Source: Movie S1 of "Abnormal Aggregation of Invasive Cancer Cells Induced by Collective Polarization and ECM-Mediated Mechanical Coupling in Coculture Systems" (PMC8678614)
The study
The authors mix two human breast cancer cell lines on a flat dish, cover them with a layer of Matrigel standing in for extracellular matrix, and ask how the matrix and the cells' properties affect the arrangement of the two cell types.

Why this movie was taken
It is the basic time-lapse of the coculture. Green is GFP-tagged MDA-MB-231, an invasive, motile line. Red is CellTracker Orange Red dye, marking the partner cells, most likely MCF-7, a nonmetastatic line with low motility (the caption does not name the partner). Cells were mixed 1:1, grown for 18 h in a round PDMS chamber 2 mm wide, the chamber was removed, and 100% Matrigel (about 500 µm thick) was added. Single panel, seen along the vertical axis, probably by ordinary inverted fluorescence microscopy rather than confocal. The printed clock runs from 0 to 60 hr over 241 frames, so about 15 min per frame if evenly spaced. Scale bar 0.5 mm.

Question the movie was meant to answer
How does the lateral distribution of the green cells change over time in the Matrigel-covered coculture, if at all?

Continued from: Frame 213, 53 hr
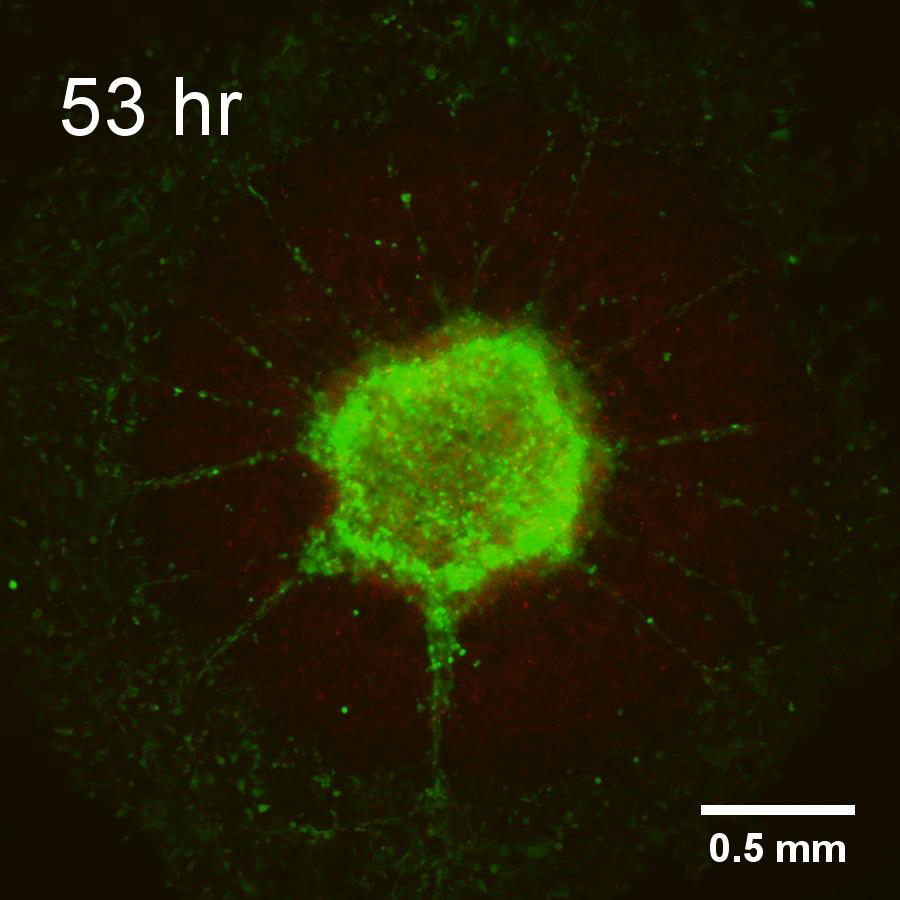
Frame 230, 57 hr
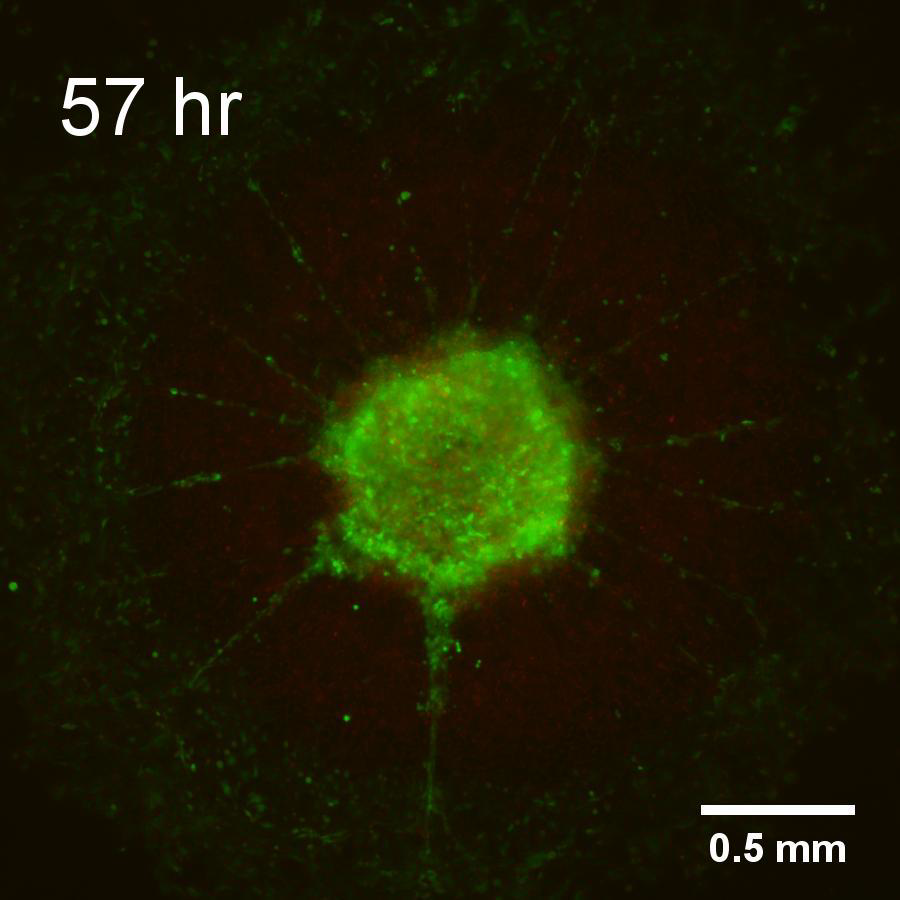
The MDA-MB-231 core is still contracting after 53 hr, so that hold was not a final balance. It narrows from just under 1 mm to about 0.9 mm across as the left, upper and right margins retreat by roughly 40-60 µm. Dimming may exaggerate this slightly, but the trailing lower-left lobe also moves inward by about 50 µm and its notch becomes shallower. That anchor is probably yielding, while the bottom stalk still holds its corner and thins to a thread below a dense upper part.

Other MDA-MB-231 cells move the opposite way. The right strand's tip advances about 0.1 mm, or some 20-25 µm/h, while its inner part fades. The left and lower-left strands also gain roughly 30-50 µm outward, so they lengthen at both ends, as expected if crawling outer cells and a contracting core stretch them. Upper-left strands differ: one strand's knot is drawn about 70 µm inward after the core, while the neighbouring strand's knot drifts about 30 µm outward.

GFP evens out further as everything dims. The overall dimming is probably exposure, but the margin keeps losing its excess over the centre and core cells keep blurring while the fringe stays sharp, so the core is probably still thickening. Partner dye persists in the core and as a halo beyond it.

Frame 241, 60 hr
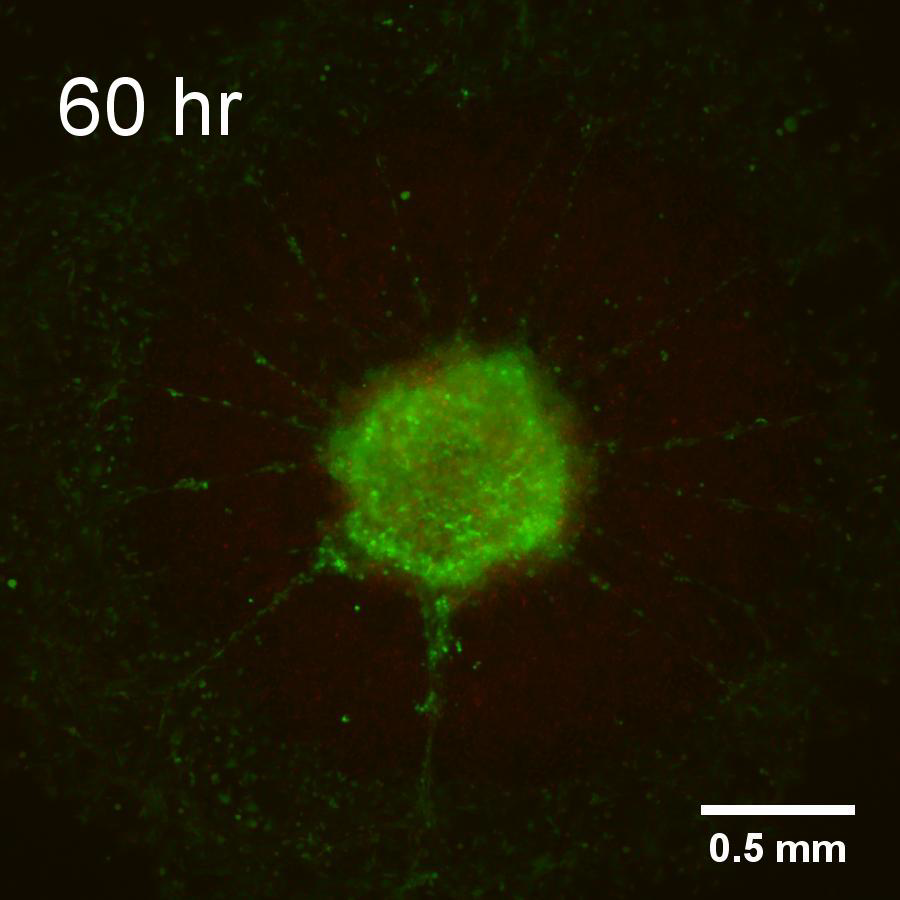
The MDA-MB-231 core is still contracting slowly at the end, from about 0.9 to roughly 0.85 mm across, mainly as its upper and left margins draw in. The left strand's inner link fades into a gap, and the pointed corner it served becomes blunt. That fits release of local tension, though dimming may hide a thin remaining link. The lower-left lobe barely moves as the core withdraws beside it, and the bottom stalk becomes patchier but holds.

Strand cells keep heading outward: knots on the left strand and the uppermost of the upper-left strands shift roughly 25-40 µm, the right strand's leading cell about 50 µm, and the lower-right clump extends into a chain. The other upper-left knot, drawn inward before, now nearly holds.

Over 60 h, most detectable GFP has gathered from a 1.6 mm domain into a compact centre while a minority dispersed, probably through contraction and crawling acting together. Partner dye persists inside, so segregation remains incomplete in projection.

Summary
The MDA-MB-231 cells leave a mixed island in two directions: most gather into a contracting core, and a minority spread outward, while partner dye marks a zone between them. At 0 hr GFP patches interlace with partner pockets across about 1.8 mm, with a dense domain of about 1.6 mm. After a 2 h lag that domain narrows steadily, by about 25 µm/h, to 1.4 mm at 7 hr, and becomes smooth and round by 13 hr. It slows from about 12 hr, nearly stalls near 1.25–1.3 mm from 18 to 31 hr, then contracts again, at about 13 µm/h from 34 hr and 15–20 µm/h after 45 hr, to roughly 0.85 mm at 60 hr. Radial strands join core to fringe early. Some later thin or break, while the bottom stalk persists. The fringe expands beyond 2.5 mm across by 18 hr and later runs out of view.

The likely mechanism is actomyosin contraction through cell contacts and shared Matrigel, opposed by anchored strands, crowding and outward-crawling cells. In other work, MDA-MB-231 spheroids drag surrounding matrix inward over hundreds of micrometres (PMC13768457). Scalloped margins between persistent corners support tension here, but force was not measured. Abrupt brightness steps shared by GFP, partner dye and background were exposure or display changes.

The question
Yes, the lateral distribution changes strongly. GFP-tagged MDA-MB-231 cells go from island-wide patches (0 hr) to a dense, rounded central domain surrounded by a largely GFP-poor partner zone (18 and 31 hr), which keeps shrinking (47 and 60 hr). Its diameter roughly halves, so its projected area falls to about a quarter. A sparse population moves outward instead.

The movie answers the question clearly for lateral redistribution, but only partly for sorting: partner dye remains within the core, and this projected view cannot separate mixing from stacking. The paper's companion confocal side view of a similar coculture favours stacking, with GFP cells on average about 20–25 µm above partner cells. Without a matrix-free or single-line control, this movie cannot show that Matrigel or the partner causes the gathering.

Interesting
1. One line shows two behaviours: a packed core and a dispersing fringe, seen clearly by 31 hr. Local contacts or pre-existing cell differences could decide which cells go where. The split is certain, its cause unknown. Photoconverting rim and central cells, then tracking and profiling them, would test this.

2. Radial strands stretch at both ends. From 39 to 57 hr inner knots on upper-left strands are drawn inward while outer cells leave; the upper-right leader reaches about 60 µm/h near 48 hr. Outer cells probably crawl along, and pull on, aligned matrix. I am moderately confident of tension, less so of matrix alignment. Laser-cutting strands should cause recoil; beads or labelled laminin would show matrix strain, and blebbistatin should reduce both.

3. The core is probably a layered cap that thickens late. Its marginal GFP climbs to about 1.9 times the central level by 39 hr, then evens out by 60 hr while core cells blur and fringe cells stay sharp. MDA-MB-231 cells probably lie over partner cells, as in the side view. My confidence is moderate, because defocus alone could blur the core; confocal sections through 60 hr with stable labels in both lines would decide.

